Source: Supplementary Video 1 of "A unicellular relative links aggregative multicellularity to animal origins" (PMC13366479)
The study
The authors grow M. vibrans, a marine, free-living, bacteria-eating unicellular relative of animals, under defined conditions and ask how its cells behave as a population and what that could say about animal origins.

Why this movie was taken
It follows the basic untreated culture after dilution into fresh growth medium. The strain is Tong (ATCC 50519), in monoxenic culture, meaning the only bacterium present is its food, Thalassospira lucentensis Mv1. No drug, stain or fluorescent marker is reported for this movie; it is a single greyscale transmitted-light panel. Methods for this type of assay give 5% seawater complete medium, an ultra-low-attachment 96-well plate, 5.0 × 10^5 cells per ml at the start and a 4× objective on an automated imager. The printed clock runs from 0 to 72 h. Methods mention imaging every 3 h, but the file has about 73 distinct frames, so the interval may be about 1 h. Scale bar 1000 µm; it implies a field about 9 mm wide, larger than a usual 96-well well, so the scale or vessel is uncertain.

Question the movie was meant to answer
How does the arrangement of the cells across the field change, if at all, over three days, and how does any change come about?

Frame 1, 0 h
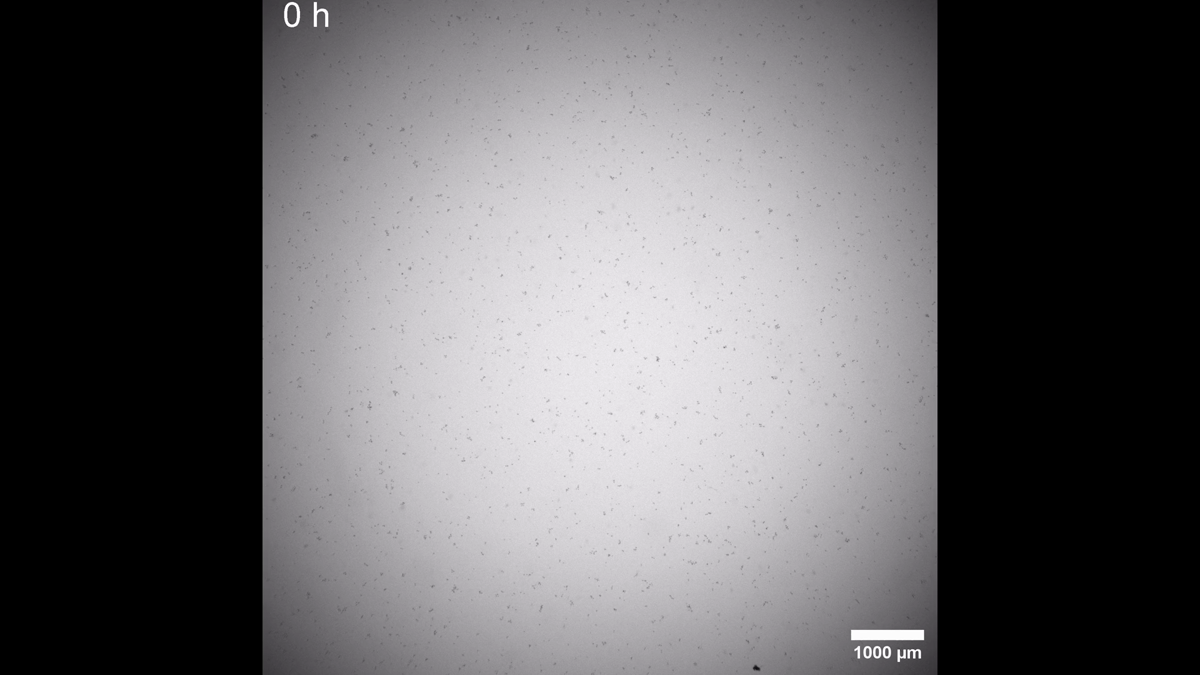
The culture begins as a dispersed population: small specks lie scattered over the whole field, with no large cell masses and no obvious empty zones around any centre. *Ministeria vibrans* is a roughly spherical cell only a few micrometres across, known from other work to eat bacteria and to bear slender radiating projections (PMC2346548), now usually described as stiff, actin-supported microvilli, together with a flagellum. Here its prey is *Thalassospira*, too small to resolve at this magnification, so predator and food share the medium but only the larger bodies absorb or scatter enough light to show.

If the scale bar is right, many specks span tens of micrometres, too large for one cell. They are probably small clusters, perhaps with trapped bacteria, carried over from the parent culture or formed during settling, while the faintest dots may be single cells or pairs. Only some one to two thousand specks show, whereas at the stated density even a 1 mm layer of medium over this field would hold tens of thousands of cells. Most of the population is therefore probably still suspended or too small to detect singly.

Fresh medium should support bacterial growth and so feed the cells, while the low-attachment surface discourages them from gripping plastic. The movie therefore asks whether the cells stay scattered, enlarge clusters by division, or come together by adhesion. Earlier work on *M. vibrans* reported both aggregated and dispersed cells in culture and adhesion genes including integrin beta and cadherin (PMC2346548), and its relative *Capsaspora* aggregates (PMC3870316), but nothing in this single frame shows which route this population will take.

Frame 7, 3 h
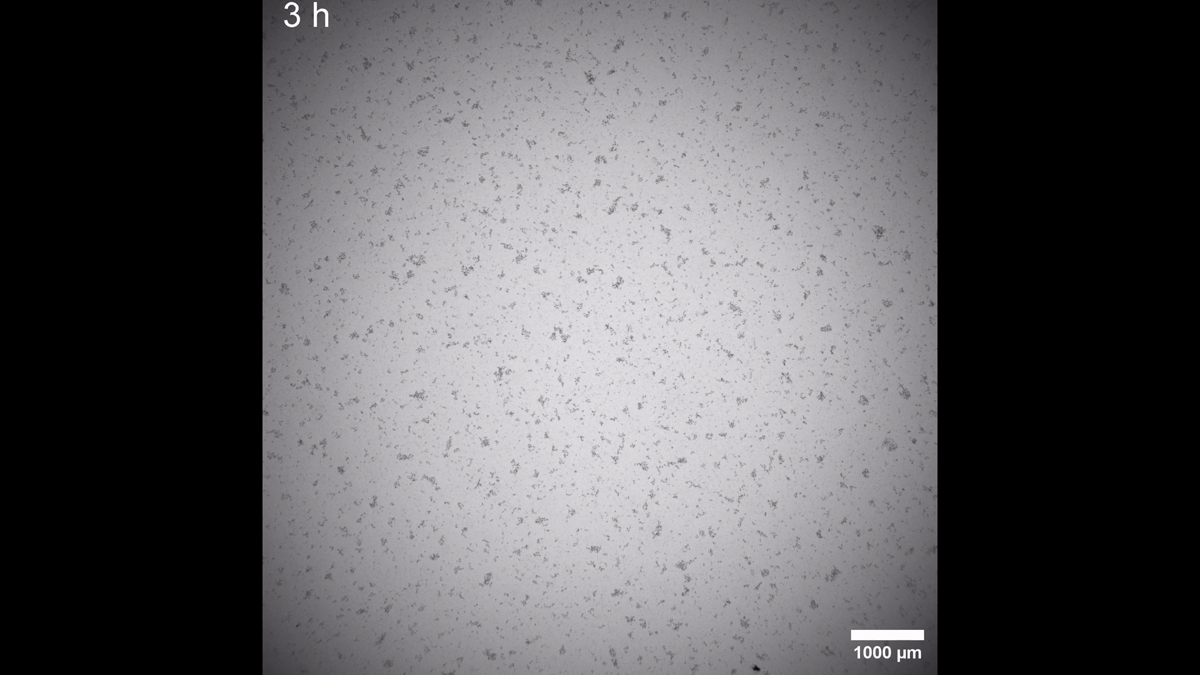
The cells are gathering on the well floor and joining into small, ragged clusters. Visible bodies become more numerous at each hour, and by 3 h loose, branched clumps sit among many fine dots across the whole field. A several-fold rise in visible material within 3 h is probably too fast for division alone. Cells a few micrometres wide sink slowly, so settling of suspended cells probably supplies most of it.

Larger clumps appear mainly between 1 and 3 h, as the floor becomes crowded. Their open, irregular outlines suggest that cells and small clusters meet and stick without rearranging into compact balls, perhaps through microvilli, surface adhesion proteins or bacterial matrix. Clusters formed in suspension and then settling could look similar, since the pattern of one hour cannot be found again in the next: the bodies are still arriving, shifting or regrouping, and are not yet held to the floor. Clumps arise everywhere, with no streaming toward a shared centre.

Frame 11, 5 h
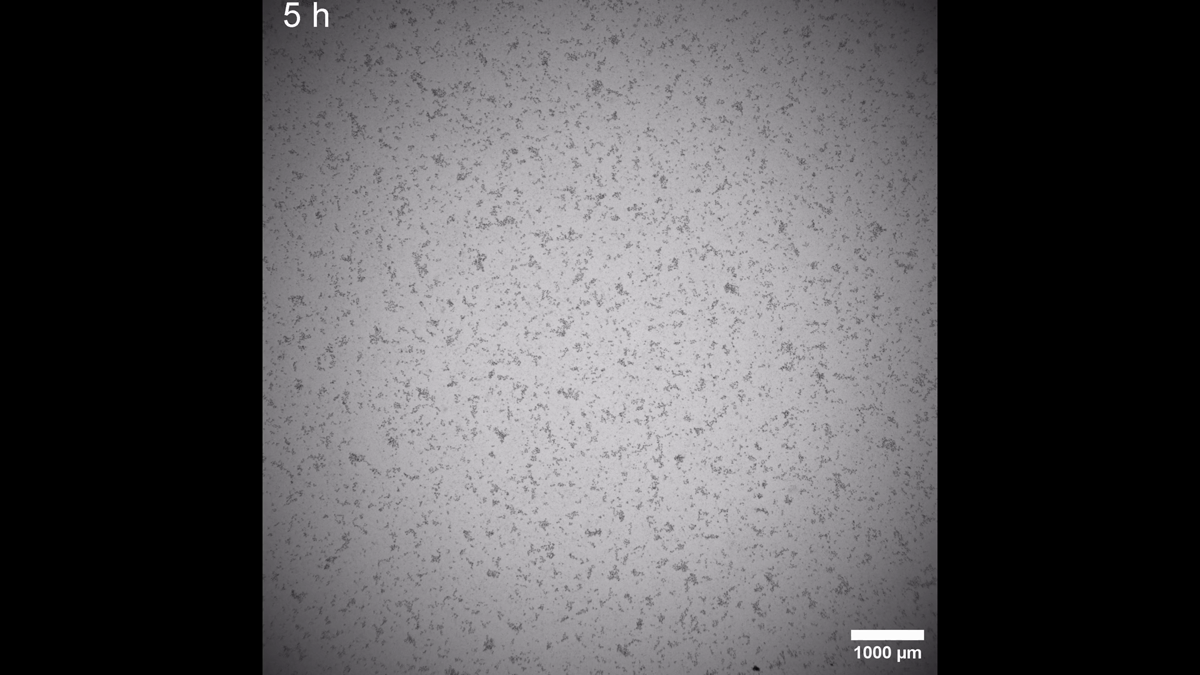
The cells continue to accumulate on the well floor and join their neighbours, so the population becomes denser without yet gathering into a few large masses. Between 3 and 5 h, small clusters and dots fill much of the space between the earlier clumps, with a clear increase by 4 h. The largest clumps enlarge little. That pattern fits suspended cells and small clusters still settling and sticking where they land; division may contribute, but probably cannot supply this much material in two hours.

The clumps are now only partly held in place. Several of the largest can be found again after an hour close to where they were, but the smaller clusters and chains around them are rearranged each time. Joining is therefore mostly local, with no sign of long-range migration or a common centre, yet most small bodies still shift, turn or change partners. The clumps remain open and branched, so contacts seem to hold without strong compaction. The field also dims; bacteria multiplying in the fresh medium would do this, but an illumination change cannot be excluded.

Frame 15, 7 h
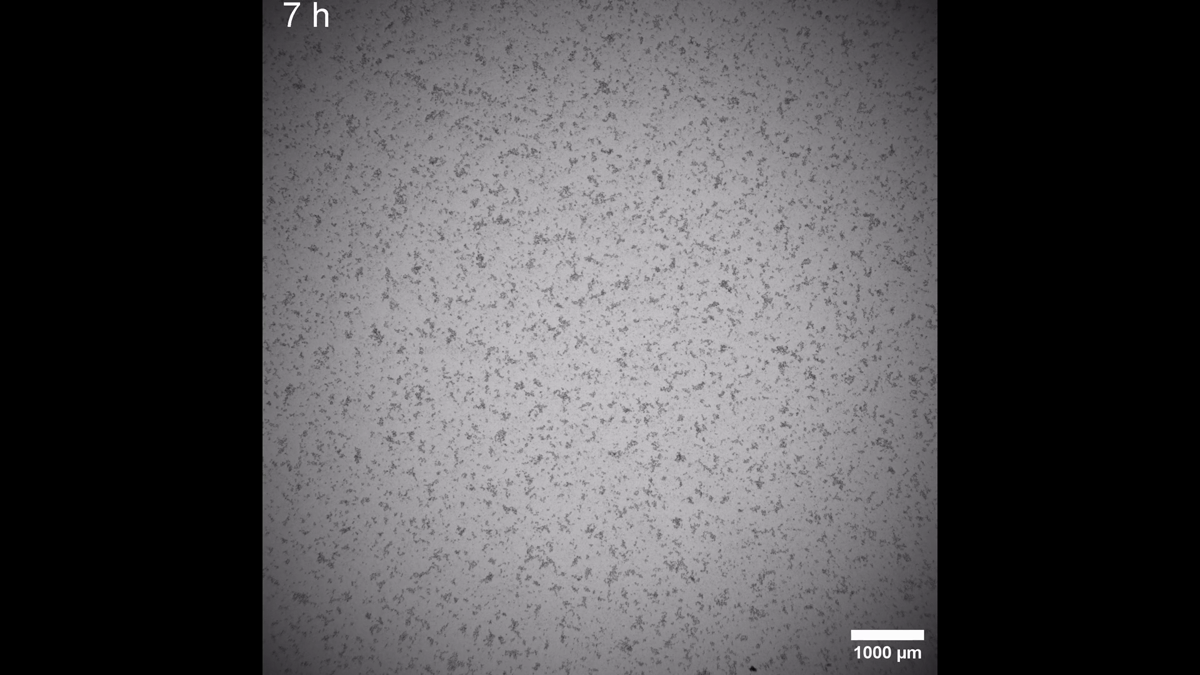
The clusters lose their freedom to move and become fixed in place. From 5 to 6 h many small clusters and chains still rearrange, but from 6 to 7 h most of the pattern, down to small clumps, survives the hour unchanged. The cells have probably gained a hold on the floor despite its low-attachment coating, or on a film of bacteria there; crowding among neighbours could also restrain them.

As they settle into place, the clusters tighten locally. Many loose, lacy chains give way to shorter, darker clumps with clearer gaps between them, and some larger clumps occupy less area. Neighbouring cells are probably increasing their contacts, drawing slender chains inward until they shorten or break. Cell-cell adhesion, microvillar contacts and actin-based pulling could all contribute, but none is resolved here. Cells stacking on existing clumps, or division within them, would also darken them, and a slight focus change could alter their outlines.

Small bodies still fill the spaces between clumps, and the visible population thickens a little further, so settling or growth may continue. The population stays spread over the whole floor, with no shared direction of travel and no dominant centre.

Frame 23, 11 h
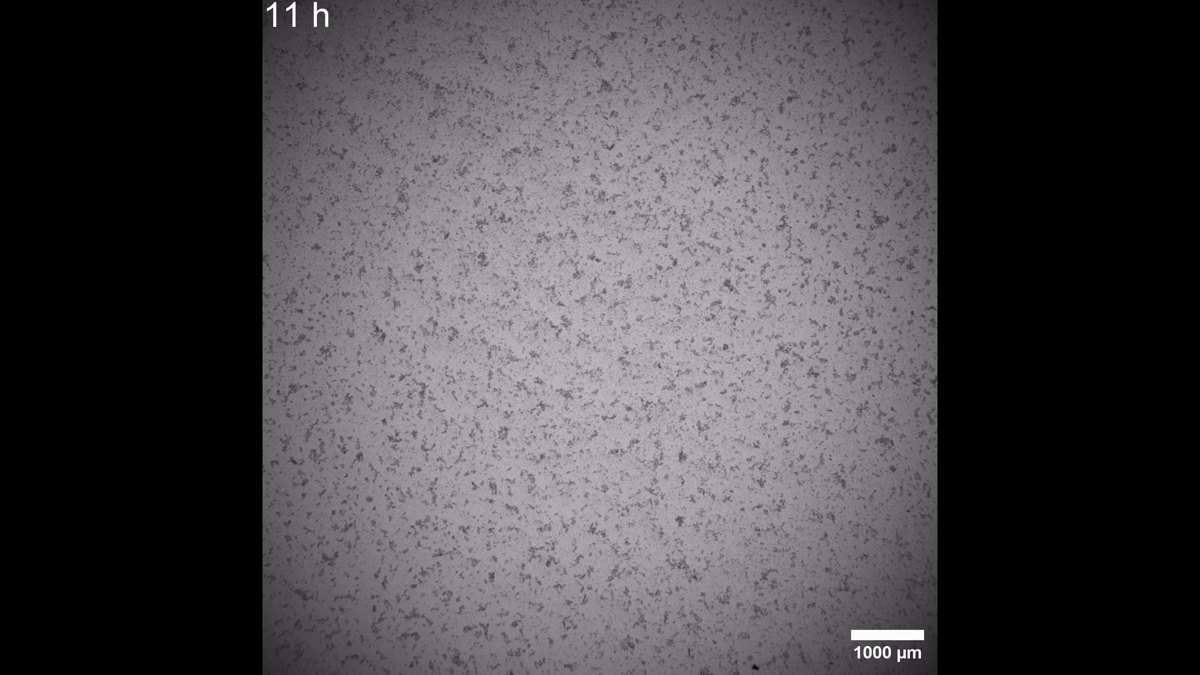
The population has largely settled into a holding phase: clumps keep their places and ragged shapes, while fine material slowly fills the gaps between them. Many of the larger clumps can be recognised hour by hour from 7 to 11 h, with only small shifts and no obvious mergers into larger masses. Their contacts therefore seem durable, and the cells show no collective migration. The tightening inferred at 7 h has not clearly continued, so part of it may have been a focus effect rather than active contraction.

Between the clumps, a grain of faint dots becomes denser, mostly at 10 and 11 h. Settling should be nearly finished by now, so these are more probably single cells or pairs from division in the fresh, bacteria-fed medium, or cells leaving clump edges. Bacterial growth may add to the haze, and slight defocus could too, since the clumps also look a little softer.

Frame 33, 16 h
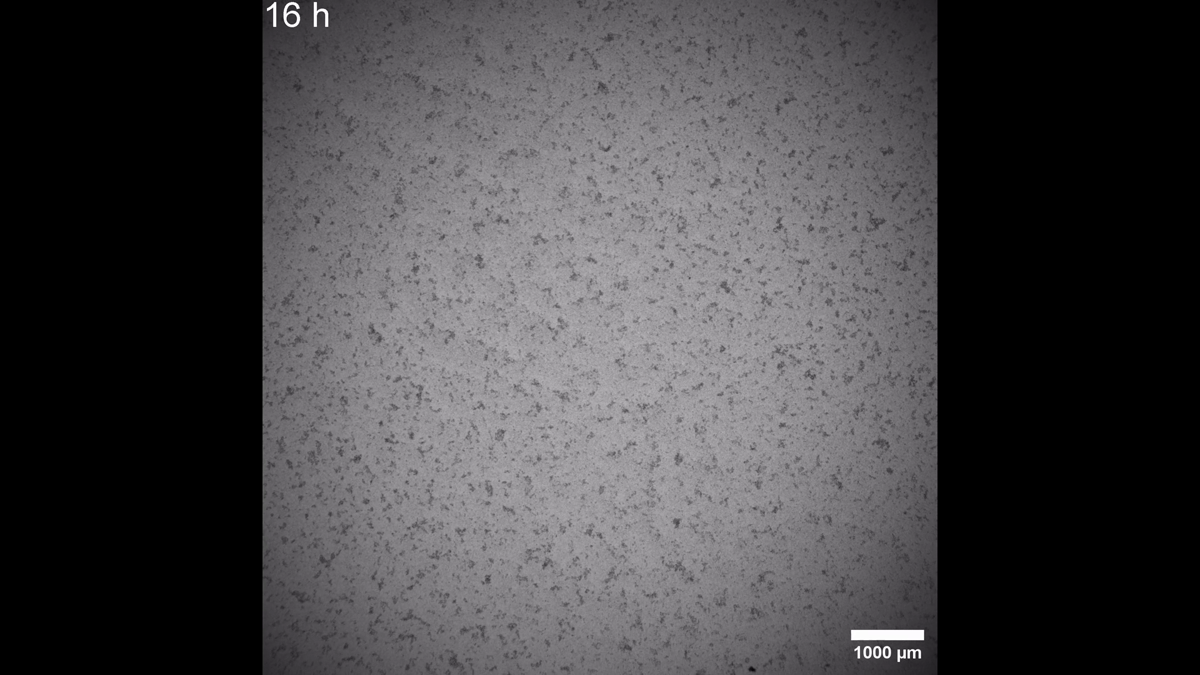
The population stays in its dispersed state: cells hold their local contacts, and no clump gathers in its neighbours. Nearly every clump, large or small, keeps its place and ragged outline from hour to hour between 11 and 16 h, so the cells are held where they are. The small displacement they share is a shift of the whole image, not migration.

The slow change is a loss of distinctness. Small clumps and thin chains fade in place into a fine, even grain, most clearly from 14 h, while the thickest clumps persist. Visible material falls by roughly a sixth, as the clear medium itself becomes several per cent dimmer. Bacteria multiplying in the medium or coating the floor could account for both, by veiling the thinner clusters. Some cells may also be flattening, or letting go of weakly held edges and spreading between clumps, but no clump is seen breaking up, so dispersal is not established. In the authors' aphidicolin-treated culture of this strain, clusters fade in the same hours, so the fading does not depend on DNA replication in *Ministeria*.

If the cells are dividing, their progeny are not building visibly larger clumps. The increase in free dots suggested at 11 h does not clearly continue, which weakens the case for division there.

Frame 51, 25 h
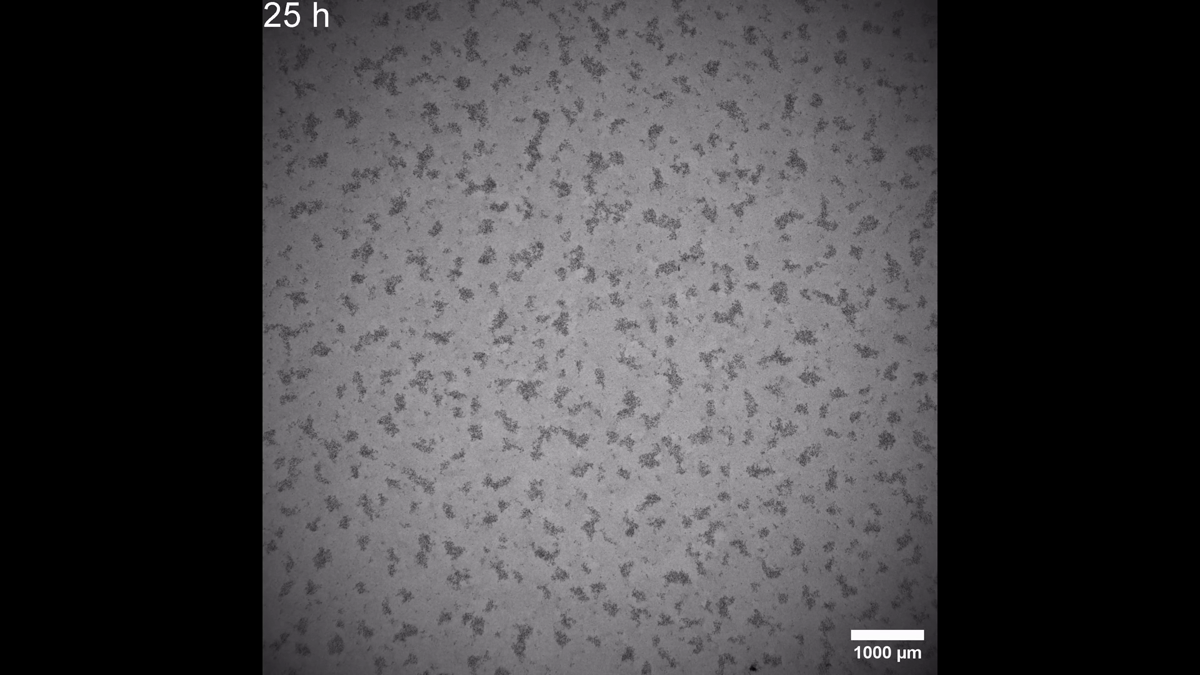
The cells abandon their fixed, dispersed state and regroup across the whole field within about two hours. Until 19 h the old clusters stay in place and keep fading. By 20 h one side of the field has broken into coarser grains while the opposite side is still unchanged, and by 21 h the old arrangement is lost everywhere and granular clumps with cleared gaps occupy the entire floor. This looks like release of a weakly held lawn that spread across the field, followed by sticking wherever loosened cells and clusters meet. The clumps then coarsen more slowly, so that by 25 h there are fewer, larger, still ragged aggregates that shift from hour to hour.

Division is not needed for this step: it is too fast, and the authors' aphidicolin-treated culture, with DNA replication blocked, regroups in the same way at 19-20 h. Loosening from the floor, motility and adhesion are the likely causes, and fluid movement could help bring loosened cells together. A one-sided start argues against a single jolt to the whole well. The medium stops dimming at about 19-20 h and slowly clears afterwards, so the regrouping may coincide with feeding overtaking bacterial growth; a food or density cue is a guess.

The aggregates hold more visible material than the faded 19 h clusters, but only about as much as at 11 h. They can therefore be built largely from cells already present.

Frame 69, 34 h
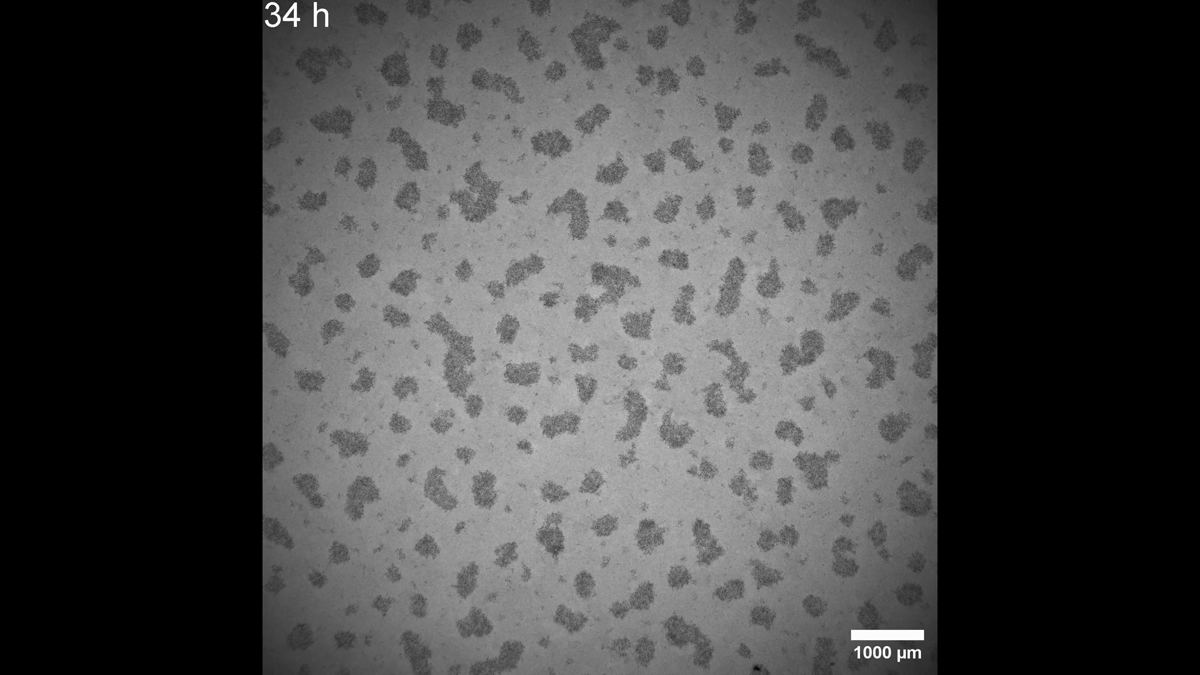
The aggregates coarsen by merging with their neighbours, and the merged bodies then smooth into more compact shapes. From 25 to 34 h, several hundred ragged clumps become far fewer, broader ones with wider clearings. Two slender clumps near the centre lie end to end at 29 h, form one S-shaped body by 31 h, and have thickened by 34 h; a nearby C-shaped aggregate partly fills its hollow. Regrouping is quickest until about 31 h, after which most clumps can be followed in place.

This rounding suggests that cells stay attached yet can change partners, so the aggregate behaves somewhat like a viscous drop, with adhesion and perhaps cell motility or contractility drawing in thin arms. The aggregates also darken against the medium as they widen, almost evenly from just inside the margin to the centre. They are probably flat, but becoming denser or thicker.

Cells are also being added. Total visible material rises by about a third in these nine hours, whereas in the authors' aphidicolin-treated culture it falls slightly over a similar span and the clumps stay small and ragged. Division in the fed aggregates is the likely source, although drug toxicity could contribute to the contrast. Mergers remain local, without a common direction, which argues against one bulk flow but not small currents. Small clusters persist in the gaps, so recruitment is incomplete.

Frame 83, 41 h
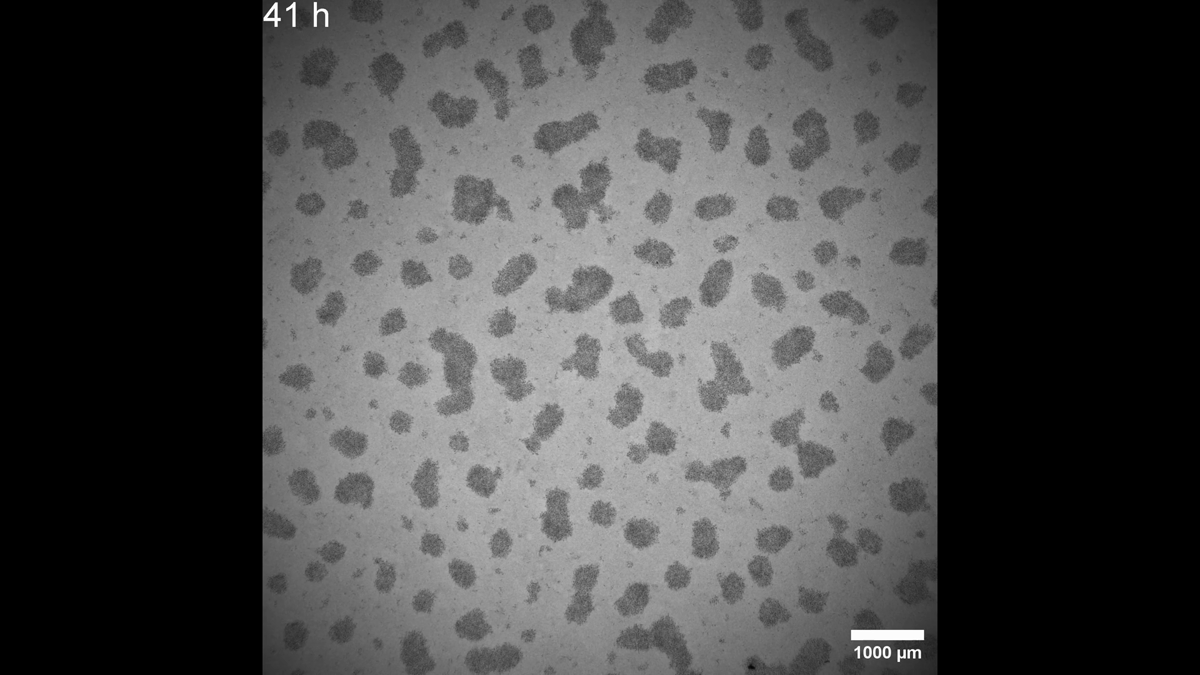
The aggregates keep joining their neighbours, and each new body then slowly rounds, leaving fewer, broader and smoother-edged masses by 41 h. The C-shaped aggregate fills its notch by 36 h, and the two-armed central one becomes an oval by 37 h, then picks up a small clump. A bent aggregate reaches a rounder neighbour by about 39 h, and by 40 h they make one lobed body whose necks still show at 41 h. Contact therefore takes about an hour or two, while reshaping takes several. This strengthens the viscous-drop reading: cells probably exchange neighbours while adhesion shrinks the exposed edge.

Whole aggregates also move. One bar-shaped clump swings from lying crosswise to nearly upright between 34 and 36 h, so it is only loosely held by the low-attachment floor. Cell motility, perhaps flagellar beating, or small currents could turn it; the lack of a shared direction favours local causes. Small clusters in the gaps are dwindling, probably by capture.

The aggregates grow as well as merge. Those that join no other large body still widen by about 15% over these seven hours and block more light, so growth inside them, probably by division, adds to the coarsening; captured small clusters supply some of it. Mergers account for the falling number of aggregates, and both processes for their size.

